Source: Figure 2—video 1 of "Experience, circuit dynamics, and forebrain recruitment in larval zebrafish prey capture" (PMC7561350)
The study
The authors raise sibling zebrafish larvae on live paramecia or on inert flakes, then compare their hunting behaviour and brain activity when they are shown prey.

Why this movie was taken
It illustrates the simultaneous recording of brain and behaviour. A Tg(NeuroD:GCaMP6f) larva, 7–8 days old, is held in agar with eyes and tail free, facing a small well holding one swimming paramecium. Left: dorsal view of one spinning-disc confocal plane of the brain; GCaMP6f is a calcium indicator, brighter when neural activity rises. The plane includes telencephalon, habenula, pretectum, optic tectum, cerebellum and hindbrain. Coloured pixels over the grey image presumably mark activity above a threshold; no colour scale is given. Top right: prey position and tail. Bottom right: eyes, with fitted ellipses and axes used to measure eye angle. Cameras were synchronised at 3.6 Hz; playback speed is not stated, and there is no clock or scale bar. First and last frames look differently mounted, so more than one fish may be shown. Feeding history is not stated.

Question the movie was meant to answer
Where and when does brain activity change while the larva views prey, and how does it relate to eye and tail movements?

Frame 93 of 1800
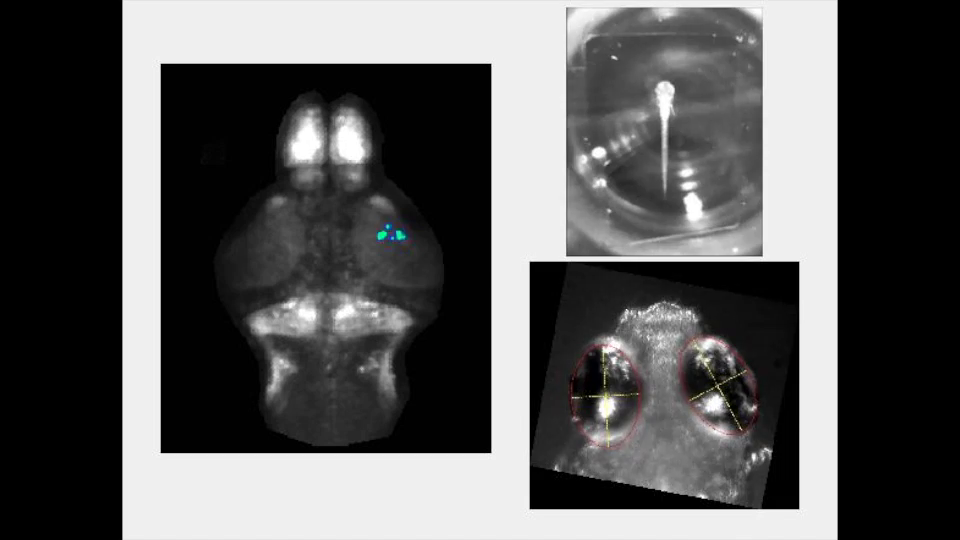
The larva's hunting circuit runs from retina to tail. In zebrafish larvae, retinal ganglion cells project only to the opposite optic tectum (PMC6884480), where visual space is mapped: from other work, frontal space lies anteriorly and rearward space posteriorly. Pretectal neurons help recognise small moving objects, and hindbrain circuits produce eye convergence and tail bends. Forebrain regions, including habenula and telencephalon, may modulate whether the fish hunts. The title card introduces this first animal as an experienced fish, in this study presumably one raised on live prey. The experiment asks which areas become active as a paramecium swims past, and whether that activity leads to hunting.

At this moment the larva probably sees prey but shows no sign of pursuing it. The paramecium, a small moving speck, lies ahead and to the left, and activity is confined to a small cluster in the anterior half of the right tectal lobe, as crossed input from a fairly forward object predicts; spontaneous tectal activity is still possible. The tail is straight. The right eye is turned nasally by nearly 30° while the left lies parallel to the body, so the larva is gazing sideways to the left rather than converging its eyes as in a hunt. The bright telencephalon and cerebellum reflect dense NeuroD-driven indicator rather than activity, because the grey brain image is a fixed reference that does not change with time.

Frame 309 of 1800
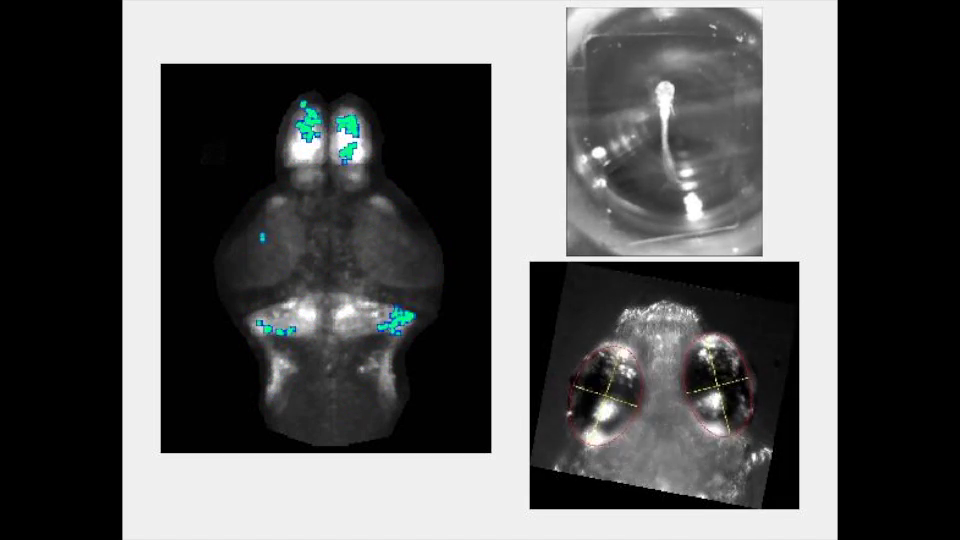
The larva now goes from watching prey to hunting. With the paramecium close to the left of the head, right tectal neurons respond and then both telencephalic lobes. A slight rightward tail bend accompanies a small eye movement but no convergence. When prey drifts across the front of the snout, a large right pretectal-anterior tectal group switches on. Both eyes then swing inward (combined nasal rotation rises from about 30° to about 50°), the tail tip flicks twice and lateral cerebellum activates on both sides. As prey passes to the right, left pretectum and tectum take over, fitting crossed retinal input. The eyes relax after about 15 frames and the burst subsides; right tectum answers again when prey returns to the left.

A second convergence, with a leftward tail bend and bilateral lateral cerebellar activity, comes while prey is far ahead on the left, with only sparse tectal activity. Finally the tail bends right as both eyes rotate rightward, toward prey far ahead on the right, with telencephalon and lateral cerebellum active but almost no tectum. Eyes and tail moving the same way look like a turn rather than a strike. The cerebellar signal probably comes from granule cells receiving movement-related input, though tissue shift cannot be excluded.

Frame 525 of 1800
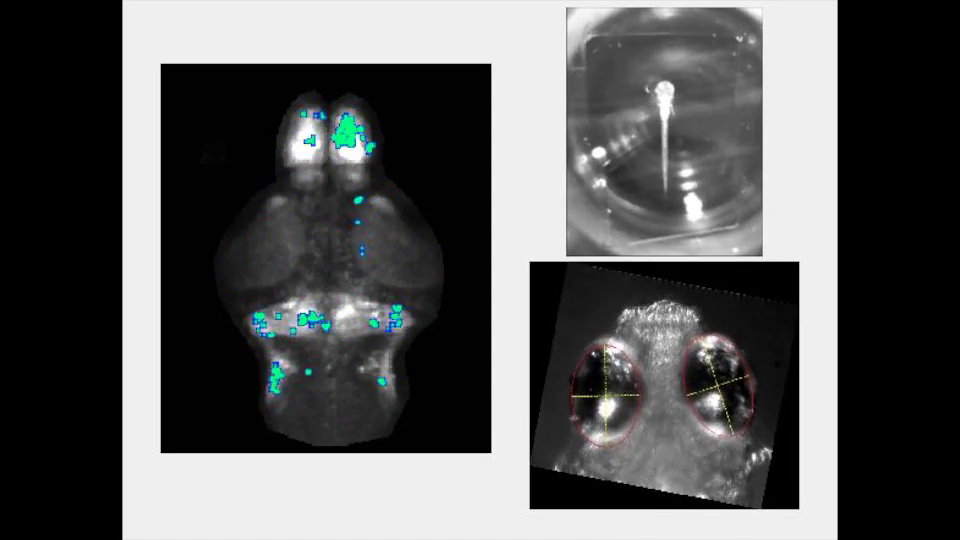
The larva now makes two hunting attempts, the second ending in vigorous swimming. As prey far ahead on the right drifts inward, the eyes converge with a slight rightward tail bend and weak left pretectal activity. They stay converged for about 95 frames, even while prey wanders far to the left and the tectum is nearly silent. When the paramecium reaches the snout, pretectal-anterior tectal groups on both sides and the cerebellum activate and the tail bends right, the side prey moves to; the left group then dominates until the eyes relax. Prey crossing back to the left recruits the right counterparts without convergence, which strengthens the case for crossed retinal input.

The next hunt is clearer. With prey ahead on the left, right pretectum and both sides of the cerebellum activate, the right eye swings strongly nasally and the tail bends left, toward prey. Cerebellar and hindbrain activity grows as prey swims up to the snout. The tail flicks left again, then beats to both sides as the eyes spring apart, perhaps a capture attempt that the agar holds in place. Telencephalon, mostly right, lights up with this beat.

Finally prey sits close to the left and the tail is straight while telencephalic, cerebellar and lateral hindbrain signals linger, as slow calcium decay would predict.

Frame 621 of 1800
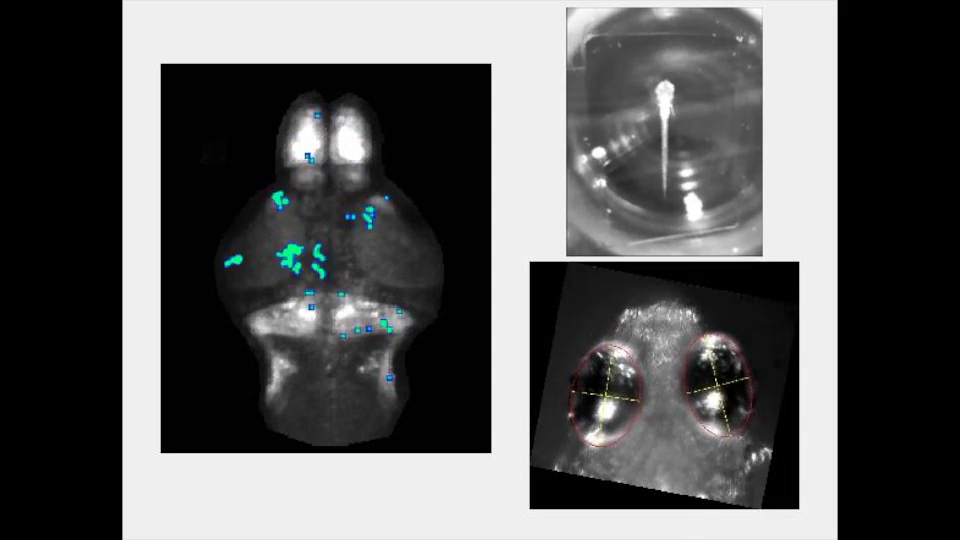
The larva's tectum now shows its visual map at work, and the larva turns its gaze and tail slightly toward prey without hunting. Cerebellar and hindbrain signals from the earlier swimming die away. With the paramecium straight ahead, anterior tectal-pretectal neurons activate on both sides, more strongly on the right. Once it moves to the right of the head, the right side largely falls silent, while a left anterior, probably pretectal, cluster and a separate group farther back in the left tectum take over. This backward shift fits crossed retinal input and topographic mapping better than spontaneous activity.

The left response weakens as prey moves away, then surges as prey comes back toward the head. At the start of this surge the left eye rotates nasally and the right eye swings outward, both turning right, and the tail tip bends slightly right, toward the prey. Combined nasal rotation stays near 25°, half that of a hunting convergence, so this is a gaze shift with a small turn. Strong tectal-pretectal activity therefore does not by itself produce convergence. The renewed activity could reflect the nearer prey or the image motion caused by the eye movement; this sampling cannot separate the two.

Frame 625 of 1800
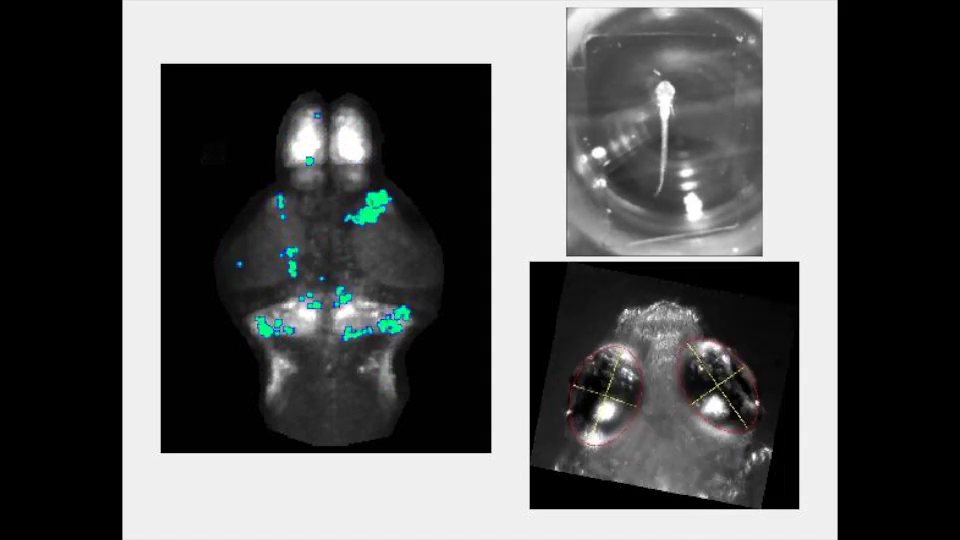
The larva again converts sight of prey into a coordinated hunting response. The probable paramecium has just moved from beside the right of the head to ahead of the snout, slightly left, and a large right anterior tectal-pretectal group activates while the left tectal response dwindles to medial remnants. This matches crossed input from the frontal field. Both eyes rotate nasally, the right far more strongly, raising the combined angle from about 25° to about 50°, and the tail curves gently left, toward the prey.

From other work, pretectal neurons are recruited at hunting initiation, and stimulating single ones can evoke hunting-like behaviour (PMC6783268); their output probably recruits hindbrain motor networks for convergence and an orienting bend. In this study's own averages over nine convergences with prey on the left, right pretectal activity builds before the eyes converge and cerebellar activity peaks with them, but these few frames cannot show which came first. Lateral cerebellum also activates on both sides here, probably granule cells receiving movement-related or motor-command input, although tissue shift could contribute. Forebrain activity remains limited to small telencephalic spots, so these frames show no broad telencephalic recruitment.

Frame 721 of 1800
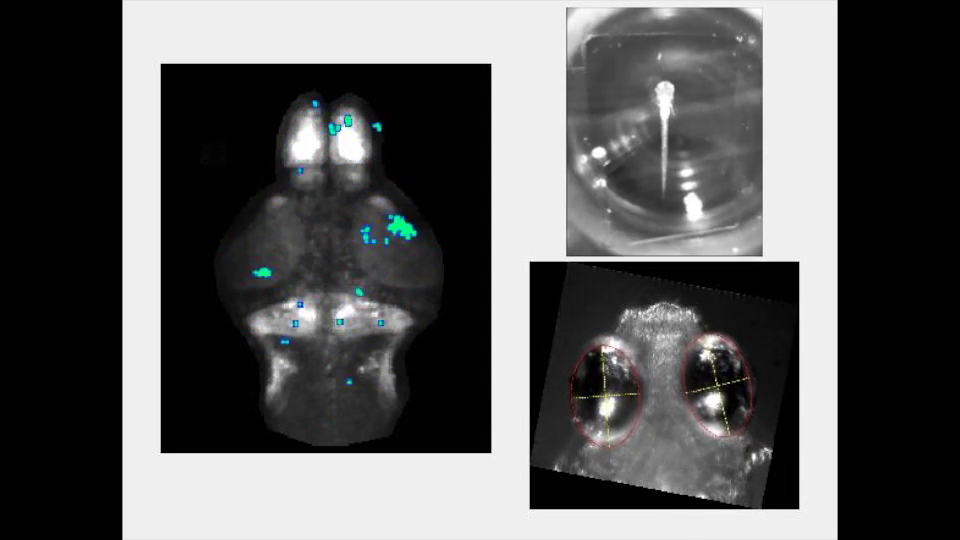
The larva ends the hunting bout without pursuit, then keeps seeing prey without re-engaging. The tail straightens first and the cerebellar signal collapses with it, supporting a link to the movement (real input or tissue shift). The eyes stay converged while the right tectum falls almost silent, so this plane shows no sustained tectal activity holding them there; oculomotor and hindbrain circuits probably do.

As the probable paramecium appears to the left of the snout, a cluster activates farther back in the right tectum than during the bout, consistent with crossed, topographic input. It grows into a larger, more medial group as the eyes swing back outward. That rotation itself shifts the image on the retina, so self-generated motion may add to the response. Right anterior tectum then activates again, with the eyes still relaxed and the tail straight, confirming that a tectal response alone is insufficient for hunting. The small left posterior tectal cluster and scattered telencephalic spots have no clear visual or motor partner and may be spontaneous.

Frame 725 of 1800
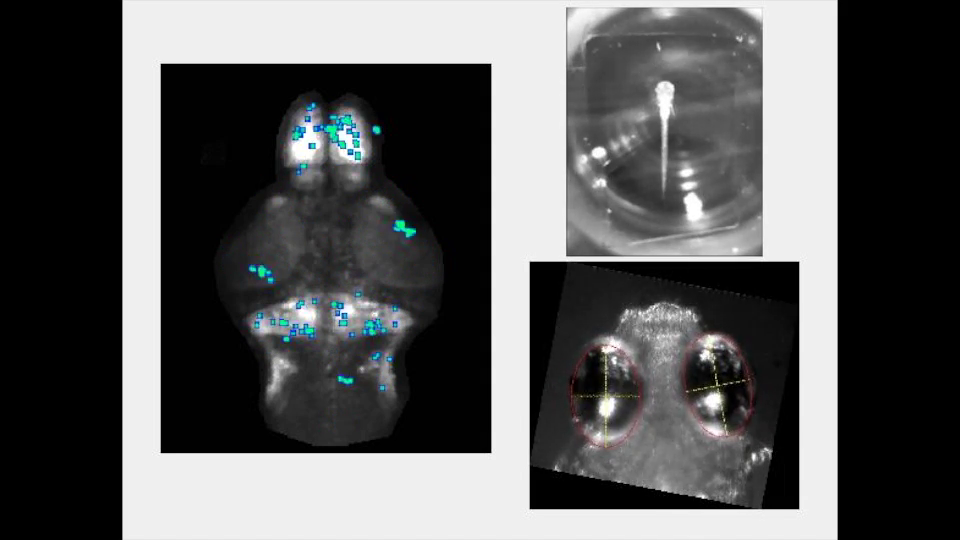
The larva's visual response to prey is fading while weak, scattered activity appears in forebrain and hindbrain, without a hunt. The right anterior tectal group shrinks to a small remnant and its medial companions fall silent. The probable paramecium lies ahead and slightly left, swimming away from the snout, so the crossed frontal input fits; a more distant prey may drive fewer neurons, though adaptation or calcium decay could also explain the loss. The small left posterior tectal cluster persists without an obvious visual partner.

Meanwhile, many isolated spots arise together in both telencephalic lobes, across the cerebellum and in the right hindbrain. The tail is straight and the eyes remain unconverged, so this activity builds before any movement is visible. It could reflect arousal, preparation for a movement, or a tail flick missed between samples. The spots lie mostly in the brightest tissue, where a small tissue shift would also cross threshold, and the fixed grey brain image would not reveal one. A straight tail at this instant therefore does not show that the cerebellar signal is unrelated to movement.

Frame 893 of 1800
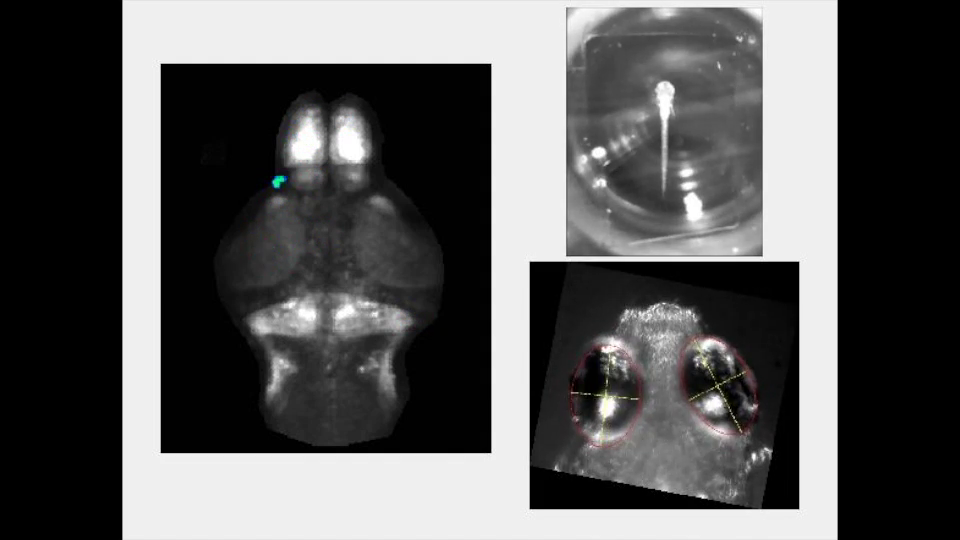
The larva first makes a strong tail movement that is not a hunt, then its visual response follows prey across the midline. At the start the tail sweeps far to the right while prey swims away ahead. Both cerebellar lobes, right lateral hindbrain and both telencephalic lobes activate strongly, yet the eyes do not converge and the tectum is nearly silent, so this looks like a turn or struggle. Cerebellum and then hindbrain quiet quickly; telencephalic activity outlasts them, lingering longest on the right.

With the paramecium close on the left of the head, a right medial, posterior tectal group activates. When it crosses to the right, a left anterior tectal-pretectal column takes over and moves back and forward with it, again fitting crossed retinal input. While this left response is still strong and prey is ahead on the right, the left eye turns nasally to join the already inturned right eye and the tail bends slightly right. Combined nasal rotation reaches only about 30°, so this is a partial convergence with a small turn toward prey. The left response then fades as prey swims far to the right, and the left eye later swings back outward as the right turns further nasally. The lone spot beside the habenula is at the brain's margin and hard to interpret.

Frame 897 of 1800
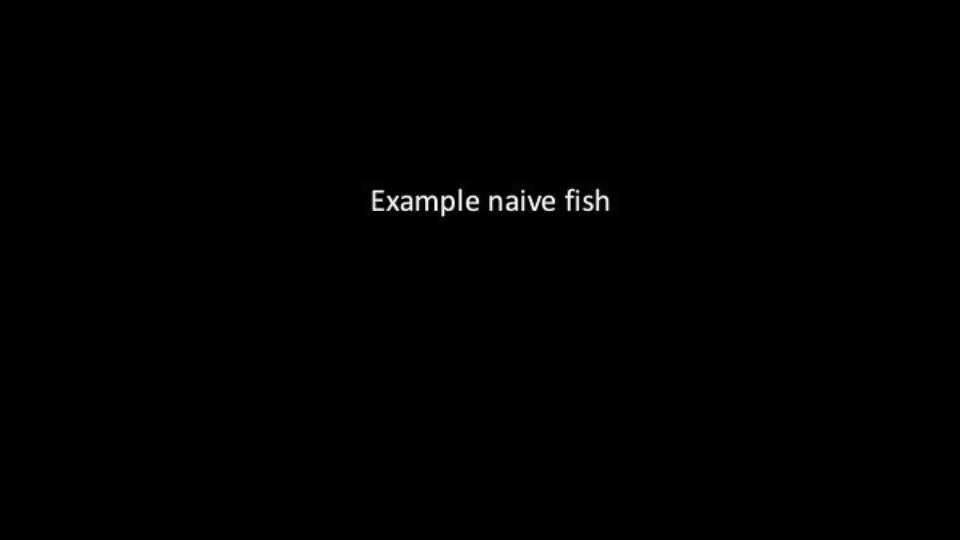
The experienced larva's visual system re-engages with prey just before its recording ends, but without a hunt. With the probable paramecium well ahead and to the right, a compact left anterior cluster, probably pretectal or anterior tectal, switches on, again fitting crossed input from the frontal field. The right eye stays turned nasally, the left remains nearly parallel to the body, and the tail is straight. The spot beside the habenula shrinks as this cluster appears, and its role remains unclear. The recording stops too soon to tell whether the response would have led to convergence.

The title now introduces a naive fish, in this study presumably one raised on flakes without live prey, to set against the experienced one. Prey detection and hunting are largely innate in zebrafish, so a naive larva should still respond visually. In another study, larvae reared with live prey captured more, mainly through better capture success with a modest rise in hunt rate (PMC7561354), so experience could change how readily a visual response engages motor or forebrain circuits. One animal of each kind can only illustrate this.

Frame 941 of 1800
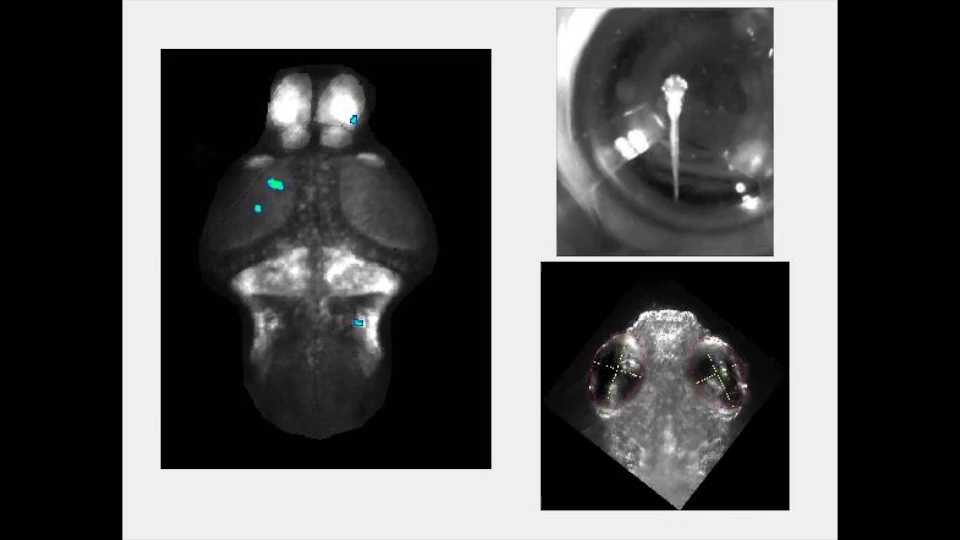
The naive larva's visual system already registers prey, but there is no sign of a hunt. A compact group in the anterior, medial left tectum and a smaller one farther back within the same lobe are active, while the right tectum is silent. The paramecium is at the far right side of the well, slightly ahead of the head, so this fits crossed retinal input, although spontaneous tectal firing cannot be excluded. The tail is straight. Both eyes are turned nasally, by roughly 20–25° each. That combined angle, about 45–50°, matches the experienced fish's during its hunts, so these eyes may have converged before the recording starts, or they may simply rest more inturned in this animal.

Isolated spots at the lateral edge of the right telencephalon and in the right hindbrain are too few to suggest that forebrain or motor circuits have been broadly recruited. The bright telencephalon, cerebellum and lateral hindbrain again reflect dense indicator. Because this is the first view of this fish, it sets a starting point; it says nothing yet about how experience alters the link between seeing prey and hunting.

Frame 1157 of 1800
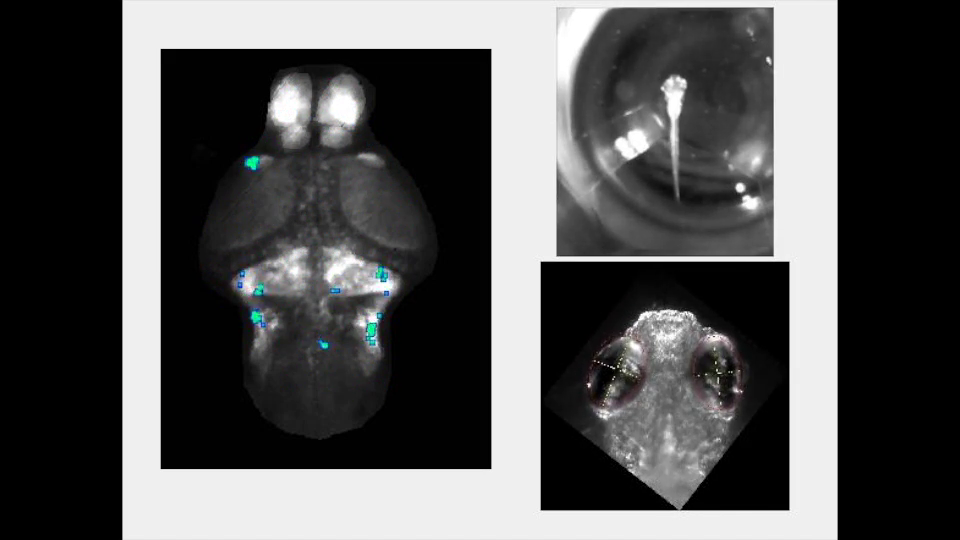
The naive larva's brain responds strongly as prey crosses in front, and the larva moves, but it does not sustain a pursuit. Left and right tectum answer in turn as the paramecium passes on the opposite side. As it crosses the snout from left to right, a large left pretectal-anterior tectal group activates, beginning just before prey crosses, perhaps because the inturned right eye sees past the midline. The tail tip then hooks right, toward prey, and both telencephalic lobes, cerebellum and hindbrain join in. The eyes were already inturned and mostly shift a little to the right, so this could be an orienting bend within a hunt, but no fresh convergence marks its start. The right pretectal group joins once prey is ahead on the left.

The left eye later swings back toward parallel, and left pretectal, then tectal groups follow prey out to the right. A burst in cerebellum and mainly right hindbrain has no visible movement partner.

Finally, the left eye turns nasally as the right turns outward, a conjugate rightward saccade. Lateral cerebellum activates on both sides while the tail is still straight; it then peaks as hindbrain activity surges and the tail bends right twice, with prey far to the right. These signals therefore accompany both eye and tail movement here.

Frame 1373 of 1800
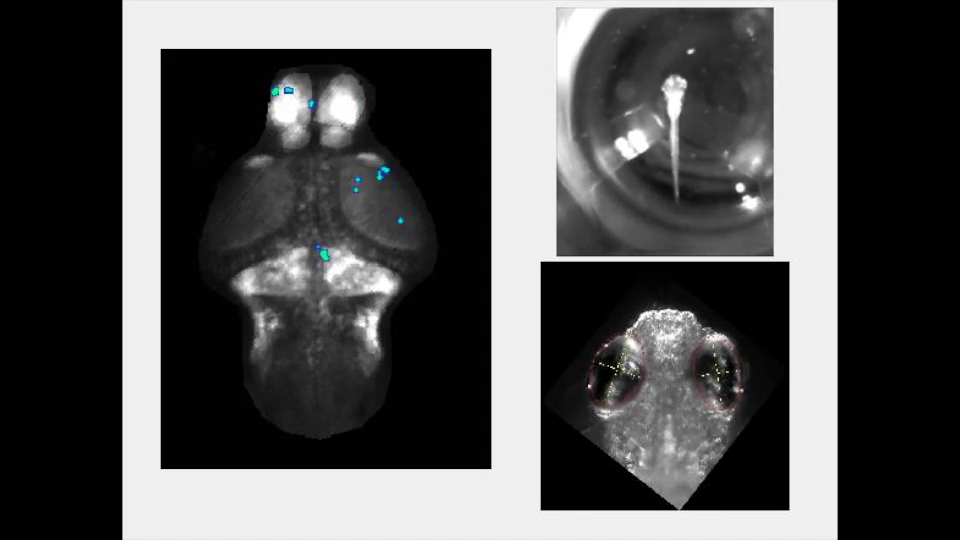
The naive larva first bends its tail toward prey, then registers it clearly at close range without hunting. With prey to the right, the tail bends right again with lateral cerebellar and mainly right hindbrain activity. The paramecium then crosses to the left. Ahead on the left it drives a few right anterior tectal neurons; beside the head it drives a large patch farther back in the same lobe, in neuropil and adjacent cells; and as it moves forward, activity returns to the anterior end. This fits crossed, topographic input. Left telencephalic spots accompany these responses, yet the eyes do not converge and the tail stays straight.

Once prey is far ahead or at the right edge of the well, the tectum falls nearly silent, possibly because the image is too small or its neurons have adapted. Lateral cerebellum activates on both sides, first without visible movement, then as the right eye turns inward by about 10° with a slight rightward tail bend. This partial convergence goes no further.

Prey passing left again drives a chain of right tectal cells. Finally it is ahead and slightly right with only weak right tectal spots left, most simply a fading response to prey that has just crossed over, as slow calcium decay would leave.

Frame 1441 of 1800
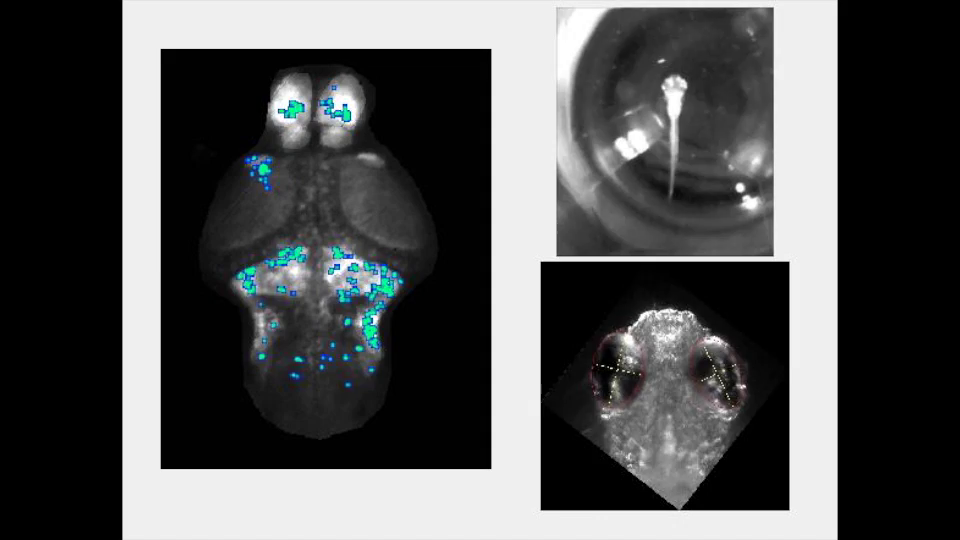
The naive larva now goes from seeing prey to moving, but the movement resembles a turn more than a hunt. After an almost silent tectum, the left pretectal-anterior tectal group switches on with the probable paramecium ahead and slightly right, as crossed input predicts. As prey crosses to the left, both eyes shift leftward, the right turning nasally and the left toward parallel, with a short bilateral cerebellar response and a straight tail. The left group outlasts the crossing, then returns more strongly with prey just before the snout. With the right eye inturned, it may see across the midline; calcium decay could also prolong the signal.

About 30 frames after the gaze shift, prey again moves ahead to the left. Cerebellum and right hindbrain begin to activate while the tail is still straight; then the tail curves slightly left, toward prey, as the left pretectal group fragments and telencephalon, cerebellum and hindbrain activate widely, most strongly in right lateral hindbrain. The eyes do not converge further with this bend. Gaze and tail have thus turned to the same side, but one after the other, so a single shared command is unlikely to explain both. Pretectal activity came first, but that order alone does not prove it triggered the turn.

